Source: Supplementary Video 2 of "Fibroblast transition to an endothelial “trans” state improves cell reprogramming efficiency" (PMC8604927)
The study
The authors treat cardiac fibroblasts and endothelial cells with the cardiac transcription factors Gata4, Mef2c and Tbx5 (GMT), with or without earlier transient expression of the endothelial factor ETV2, and test how far the cells take on cardiomyocyte features.

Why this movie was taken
It is one of three co-culture movies (ETV2 alone, GMT alone, ETV2 then GMT); by its number and the supplementary legend this is GMT alone, though no label in the frames confirms it. Adult rat cardiac fibroblasts received GFP-labelled lentiviral vectors and, two weeks later, were re-plated at 1:10 onto untreated neonatal rat cardiomyocytes, which carry no GFP. Green marks the vector-treated cells. The paper reports co-culture assessments at about 6 weeks. Single panel, live epifluorescence, at room temperature. The methods describe electrical field stimulation for these measurements, but whether it was on in this clip is not stated. Frame interval and scale are not given; no clock or scale bar is visible.

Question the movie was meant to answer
Do the GFP-labelled cells move or change shape over time, and if so, how does this relate to the cells around them?

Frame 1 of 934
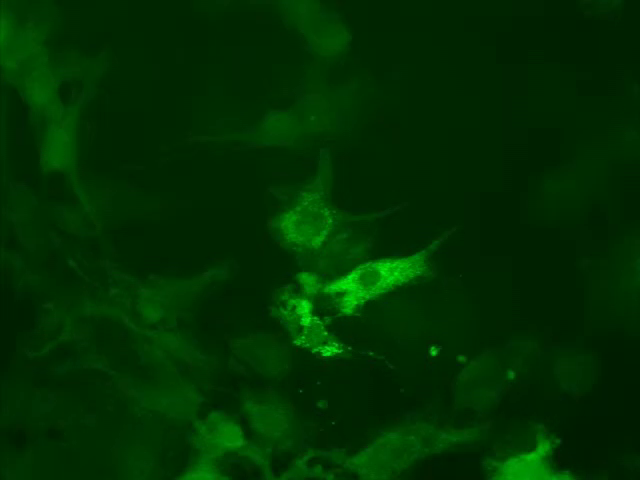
This co-culture asks whether GMT-treated fibroblasts behave like heart muscle or are simply carried by it. Gata4, Mef2c and Tbx5 are transcription factors that can switch on cardiac genes, including those for sarcomeres and calcium handling. Beneath and between the treated cells lie neonatal cardiomyocytes, which carry no GFP. In such cultures, an action potential admits calcium, the sarcoplasmic reticulum releases more, and sarcomeres shorten; gap junctions spread the beat. A labelled cell could therefore contract by itself, be triggered by its neighbours, or be pulled passively through adhesions and matrix. GFP reports vector delivery, not cardiac identity, and movement alone will not separate these options.

At this moment the labelled cells still look largely fibroblast-like: one is spindle-shaped with a tapering process, and the rounder cell beside it extends thin arms. No sarcomeric striations are visible, though cytoplasmic GFP would not necessarily reveal them. The signal is granular and over the nuclei falls to roughly half its cytoplasmic level, so some of it is probably held in vesicles or is autofluorescence. The lowest cell of the cluster is clumpy and ragged with a beaded process, perhaps a sign of stress. The many dimmer cells around them may express less GFP or lie out of focus, but untreated cells outnumbered treated ones ten to one at plating, so some could be host cells seen by their own autofluorescence. One frame cannot show whether anything is beating.

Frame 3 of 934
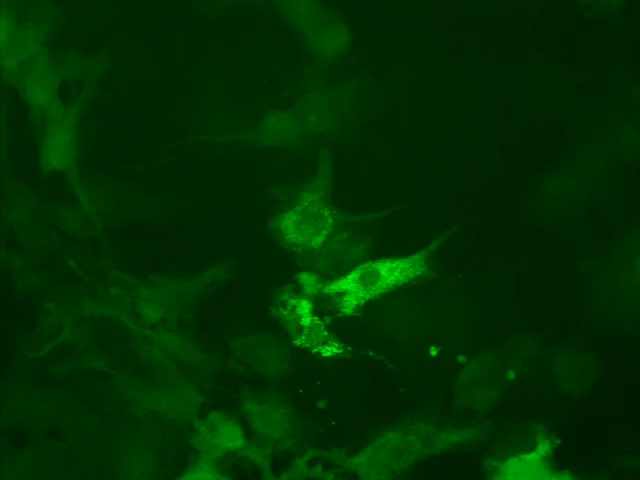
The treated cells are mechanically quiet over these two frame steps: the spindle-shaped cell, its rounder neighbour and the ragged cell below keep the same outlines and positions, and the dimmer cells around them do not shift either. A twitch of the underlying cardiomyocytes strong enough to pull on attached cells should displace them, so either the layer is between beats or any contraction here is too weak or too far away to reach them. The spindle cell's thin process can be followed slightly further at its tip, but the video encoding is sharpening between these frames, so this is not evidence of outgrowth.

Such a short stretch, with no known frame interval, does not argue against contractility. It does give a resting shape against which a later shortening or tug can be judged.

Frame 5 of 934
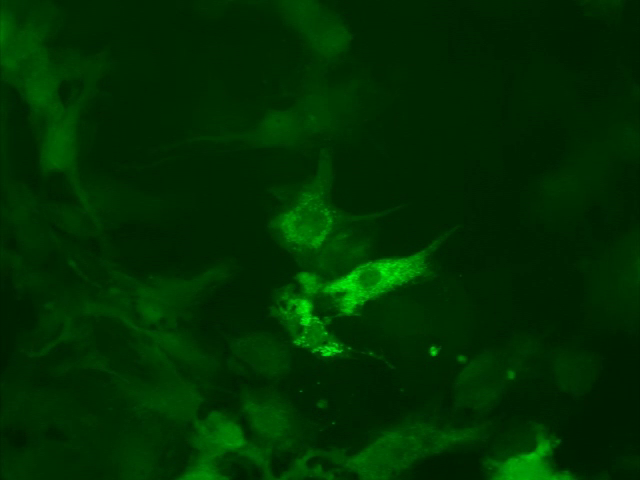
The treated cells remain mechanically quiet. The spindle-shaped cell, its rounder neighbour and the ragged cell below hold their outlines, and the thin processes, which would probably bend or slide if the matrix or a neighbour pulled on them, keep their course and tip positions. The dimmer cells farther away are just as still, so no contraction strong enough to move them is crossing the field. The haze beyond the spindle cell's tip changes slightly while video encoding settles, which says nothing about the cells. Against the spindle cell's flank, however, a very faint, broad body is present, possibly a flat, unlabelled neighbour, and it does not move either.

The unlabelled cardiomyocytes cannot be identified with confidence here and are judged mainly through what they move. This stillness therefore fits a pause between beats, but it would look the same if the cardiomyocytes near these cells were not beating or were poorly attached to them.

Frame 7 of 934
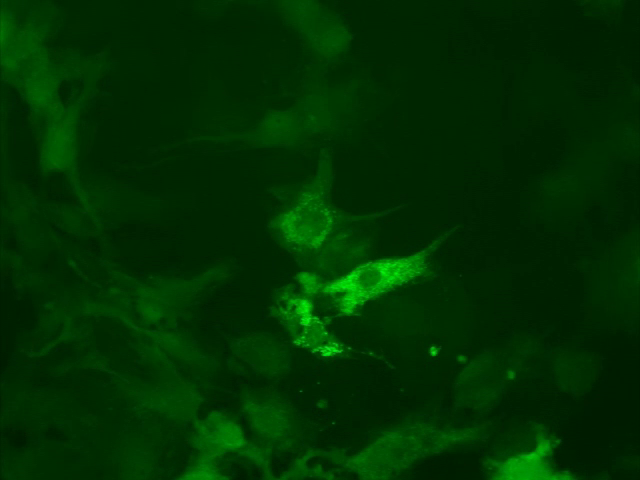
The treated cells show no contraction and are not visibly pulled over this interval. The spindle-shaped cell keeps its length, its nucleus stays in the same place within the cell body, and its process ends where it did before, as does the thin arm of the rounder neighbour. In a cell that was actively shortening, the two ends should draw together, whereas a cell carried by beating cardiomyocytes should shift or stretch along with its attachments. Neither pattern appears, and the dimmer cells around them, labelled or not, are equally still.

The quiet stretch now spans the first seven frames, but it is still under one percent of the clip. With no known frame interval, it may be only a small part of the pause between beats, so it cannot yet separate a resting co-culture from one in which these cells are mechanically uncoupled.

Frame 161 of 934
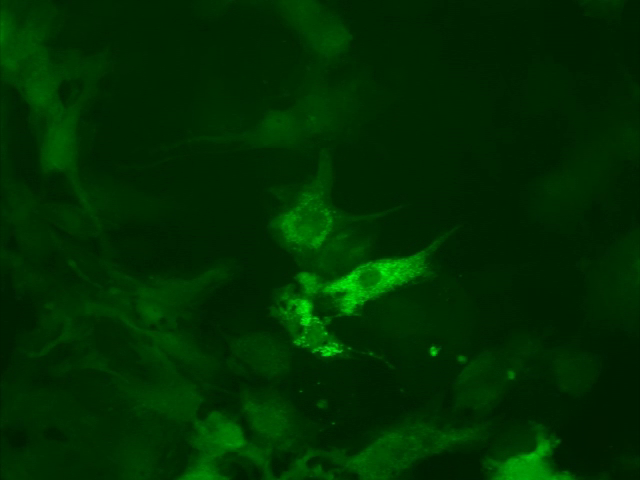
The treated cells have kept the same resting state, with no lasting shortening, migration or change of shape, and no twitch or tug anywhere in the stretch since the opening frames. The spindle-shaped cell keeps its length, nuclear position and process tip, and the rounder neighbour's arms and the dimmer surrounding cells also hold their places. A beat followed by elastic return would have shown as a brief displacement, and none occurs.

The beating ETV2-then-GMT companion culture gives a sense of scale: patches of its cells jerk about once every 24 frames. If the frame interval is the same, this stretch covers about six such cycles, so the early stillness was not just a pause between beats. The frame interval is unknown, however, so a much slower host rhythm is not excluded.

The ragged cell has not fragmented further, and its beaded process is intact. It is therefore not visibly deteriorating over this interval, although it could be damaged already or slowly dying.

Quiescent treated cells, weak mechanical coupling or a non-beating cardiomyocyte layer all remain possible. Stillness alone cannot show that GMT failed to activate cardiac genes.

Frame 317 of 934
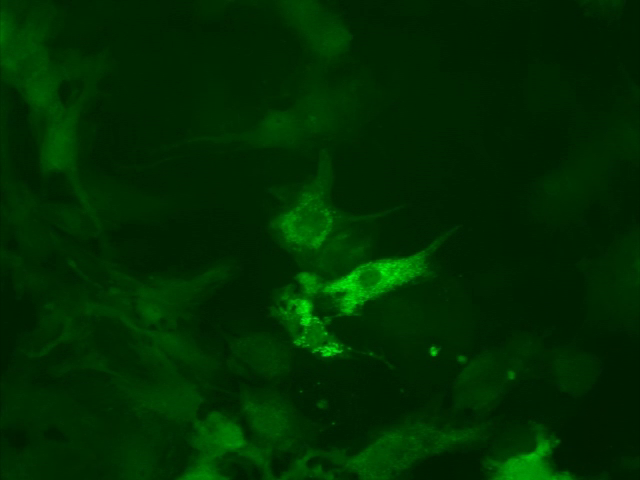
The treated cells are still mechanically quiet about a third of the way through the clip. The spindle-shaped cell keeps its length, nuclear position and process tip, and neither its rounder neighbour nor the ragged cell is pulled out of place. No shortening or tug occurs in the stretch leading here either, so the quiet is continuous and does not come from looking between beats.

The lack of lasting change says little about migration, because fibroblasts usually crawl over hours and this clip is probably much shorter. It says more about tension: the thin processes stay extended, so their adhesions are probably holding against a steady pull from actomyosin.

The spindle cell keeps its GFP apart from slight dimming shared with the whole field, probably photobleaching. Free GFP would be expected to leak out if the membrane ruptured, so this leans toward an intact cell, but only weakly, because granular signal held in vesicles could stay behind in a damaged one. Whether the cell lacks contractile machinery, is not being triggered, or lies over non-beating cardiomyocytes remains open.

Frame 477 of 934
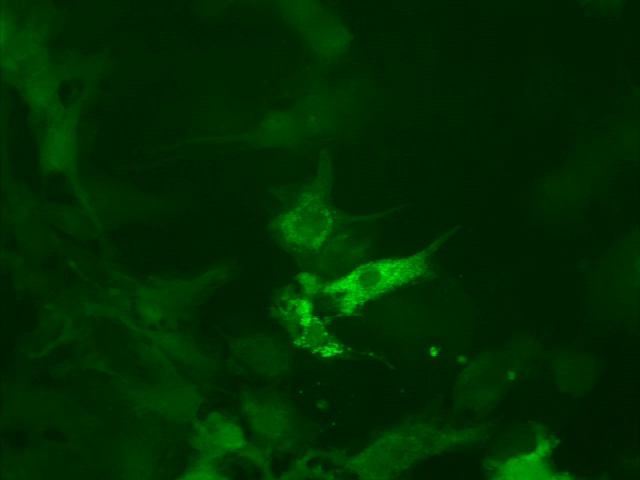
The treated cells remain mechanically quiet at about the midpoint of the clip. The spindle-shaped cell and its rounder neighbour keep their lengths and the arrangement of nucleus and process tips, and the ragged cell's beaded process is intact. No coordinated shortening or sideways tug has occurred since the last note, and the dimmer cells do not twitch either. The labelled and dim cells have begun to creep together by far less than 1% of the spindle cell's length; because the whole field shares it, this is probably stage drift and not crawling.

A cell can lie anywhere between fibroblast and beating cardiomyocyte. In the original mouse work, GMT gave cells with organised sarcomeres and calcium oscillations, yet beating was observed in only 0.01–0.1% of transduced cardiac fibroblasts (PMC7663133). Partial conversion would therefore fit this stillness, but so would unconverted fibroblasts or the absence of a trigger from nearby cardiomyocytes. With responders that rare, a single field of treated cells would usually show none. Calcium could even be cycling without visible shortening, because GFP does not report calcium.

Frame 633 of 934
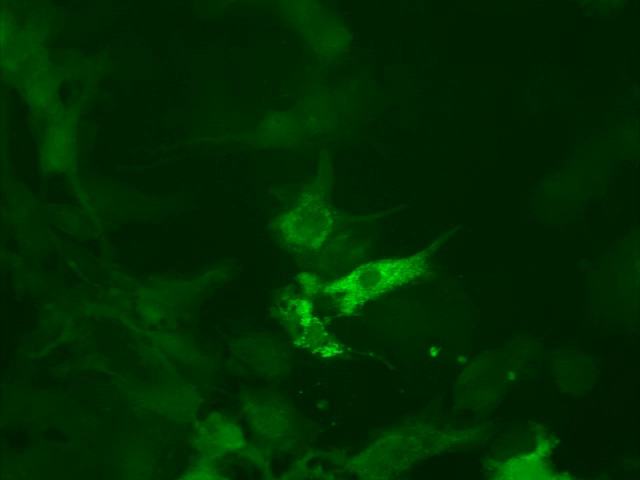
The treated cells remain mechanically quiet about two-thirds of the way through the clip. The spindle-shaped cell keeps its length, its nucleus stays in place within it, and its process and the rounder neighbour's arms keep their extent. Throughout this stretch neither cell shortens and returns, and the dimmer cells do not twitch together, so I find no sign of a beat here.

The very faint, broad, rounded body bordering the spindle cell is still there. It could be a flat cell with little GFP, or an unlabelled cardiomyocyte seen through autofluorescence. Its edge does not twitch either.

If that body, or some of the other dim cells, are cardiomyocytes, the local host layer may itself be quiet, so the treated cells' stillness would not test whether they can follow a beat. Poor conversion by GMT remains equally possible.

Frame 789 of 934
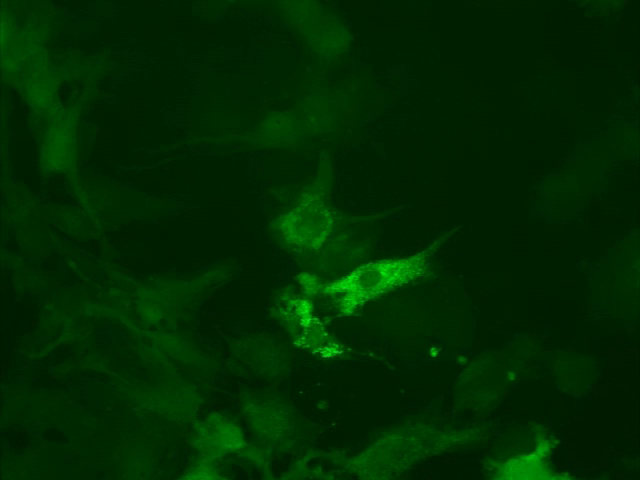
The treated cells remain mechanically quiet, and the tissue has settled into no new state. The spindle-shaped cell keeps its length and attached process, and the rounder neighbour and ragged cell keep their places relative to it. Across this stretch I see no shortening and return, and no shared tug on the dimmer cells. What does change is a slow, one-way creep that carries the labelled cells, the dim cells and loose particles together. It fits stage or chamber drift: crawling cells would move independently, and a beat would reverse.

The larger granules offer a separate clue. Bright clumps and beads in the ragged cell and its process keep the same arrangement as before. In many living cells, motor proteins move some vesicles within seconds to minutes, so these are probably aggregates or tethered, lysosome-like bodies, or the clip is too short and cool for much transport. Fine movement could also be lost in video compression.

This adds no evidence of contraction by the treated cells or of effective pulling by cardiomyocytes. It still cannot separate incomplete GMT conversion from a quiet host layer, which would need cardiomyocyte beating or calcium recorded here.

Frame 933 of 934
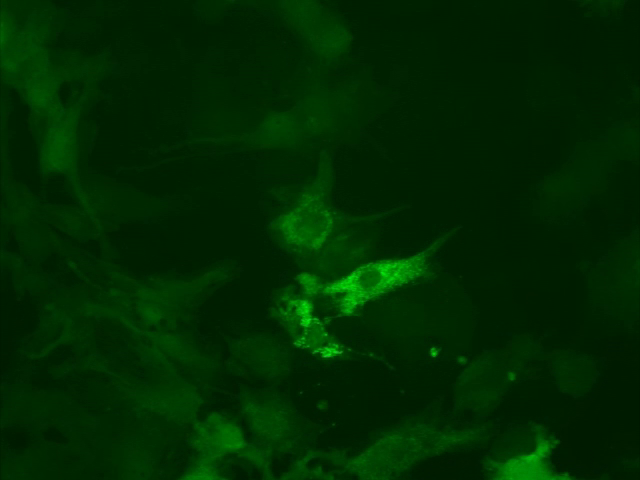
The treated cells end the clip as they began it, with no contraction at any point. The spindle-shaped cell keeps its length, nuclear position and process, and the dimmer cells show no tug. A fine strand running from the spindle cell's underside toward the ragged cell also keeps its course. If it is a cell process or matrix fibre joining them, it should have bent or stretched had either cell been tugged relative to the other. The net changes are a slow creep shared by the whole field, less than 1% of the spindle cell's length, and a field-wide dimming of about a tenth, which fit stage drift and photobleaching.

GMT-treated cells here therefore show neither their own beating nor visible entrainment by cardiomyocytes. The ETV2-then-GMT companion culture does: cells there jerk regularly, about every 24 frames, though only in patches, while the ETV2-alone culture is as quiet as this one. In a similar co-culture, human fibroblasts given GMT also failed to contract, and even a better cocktail made only about 5% of cells follow the host (PMC9259667). Incomplete sarcomere assembly, calcium handling or gap-junction coupling could explain the quiet here, but so could a non-beating host layer or absent pacing. The movie reports mechanical output only, so some cardiac genes could be active in these cells. Host beating would have to be confirmed in this same field to decide.

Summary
Cardiomyocytes beat when an action potential releases calcium and sarcomeres shorten, and gap junctions pass the trigger to neighbours. GMT can switch on parts of this machinery in fibroblasts. A treated cell could therefore contract by itself, be triggered by the host cardiomyocytes, or simply be pulled by them.

The treated cells do none of these visibly. From frame 1 to frame 933, the spindle-shaped cell keeps its length, nuclear position and process, and its rounder neighbour and the ragged cell stay anchored. No twitch occurs along the way, in the central cells or in the well-outlined dim ones. From about a third of the way through, the whole field creeps slowly in one direction, ending less than 1% of the spindle cell's length from where it began; loose particles move with the cells, so this is mostly stage drift. A rhythmic shift a tenth that size would have been detected in the central cells. The signal dims by about a tenth across the field, probably through photobleaching. No frame interval is given, so these stages cannot be converted to real time.

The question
The GFP-labelled cells neither contract nor migrate visibly. Frames 5, 317, 633 and 933 show the same cell shapes, with no rhythmic displacement between them. The movie answers the movement part clearly for the central cells, and less securely for the faintest, out-of-focus ones; it is probably too short to rule out slow crawling.

The companion cultures show that beating can be seen in this kind of recording. The ETV2-then-GMT cells jerk regularly, about every 24 frames, while the ETV2-alone cells are quiet. At the same frame interval, which is not confirmed, this clip would span nearly 40 such cycles. But the beating there is confined to patches, and GMT alone made only 0.01–0.1% of mouse cardiac fibroblasts beat in the original work (PMC7663133), so one quiet field is weak evidence about GMT in general.

The movie answers the relation to surrounding cells only partly. No pull from neighbours is visible, but the cardiomyocytes are unlabelled and their beating is not recorded. Incomplete conversion by GMT, poor coupling, a quiet host layer or absent pacing would all look like this. The lack of any passive tug hints that the local host layer is quiet or poorly attached.

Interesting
First, the spindle cell and its rounder neighbour have granular cytoplasm, and their nuclei carry roughly half the cytoplasmic signal (frames 1 to 933). Free GFP normally enters nuclei, so part of the signal may be free, with out-of-focus light adding to it, and the granules may be vesicle-bound GFP or lipofuscin-like autofluorescence. I am fairly sure of the pattern but not its cause. Anti-GFP staining, spectral imaging and unlabelled controls would test it.

Second, the ragged cell is clumpy, with a beaded process and bright particles nearby, yet it does not deteriorate further. It could be stressed, dying slowly or already dead, and vector load is one possible cause. My confidence is low to moderate. Annexin V and a membrane-impermeant dye, compared with empty-vector cells, would help.

Third, a faint, broad, rounded body borders the spindle cell throughout (clearest in frames 317, 633 and 933), and many other dim cells surround the cluster. Untreated cells outnumbered treated ones ten to one at plating, so some of these may be cardiomyocytes seen by autofluorescence, in which case their stillness would mean that the host layer is not beating here. My confidence is low. Phase contrast with a red calcium dye, then cardiac troponin and connexin 43 staining, would show their identity, activity and possible junctions.

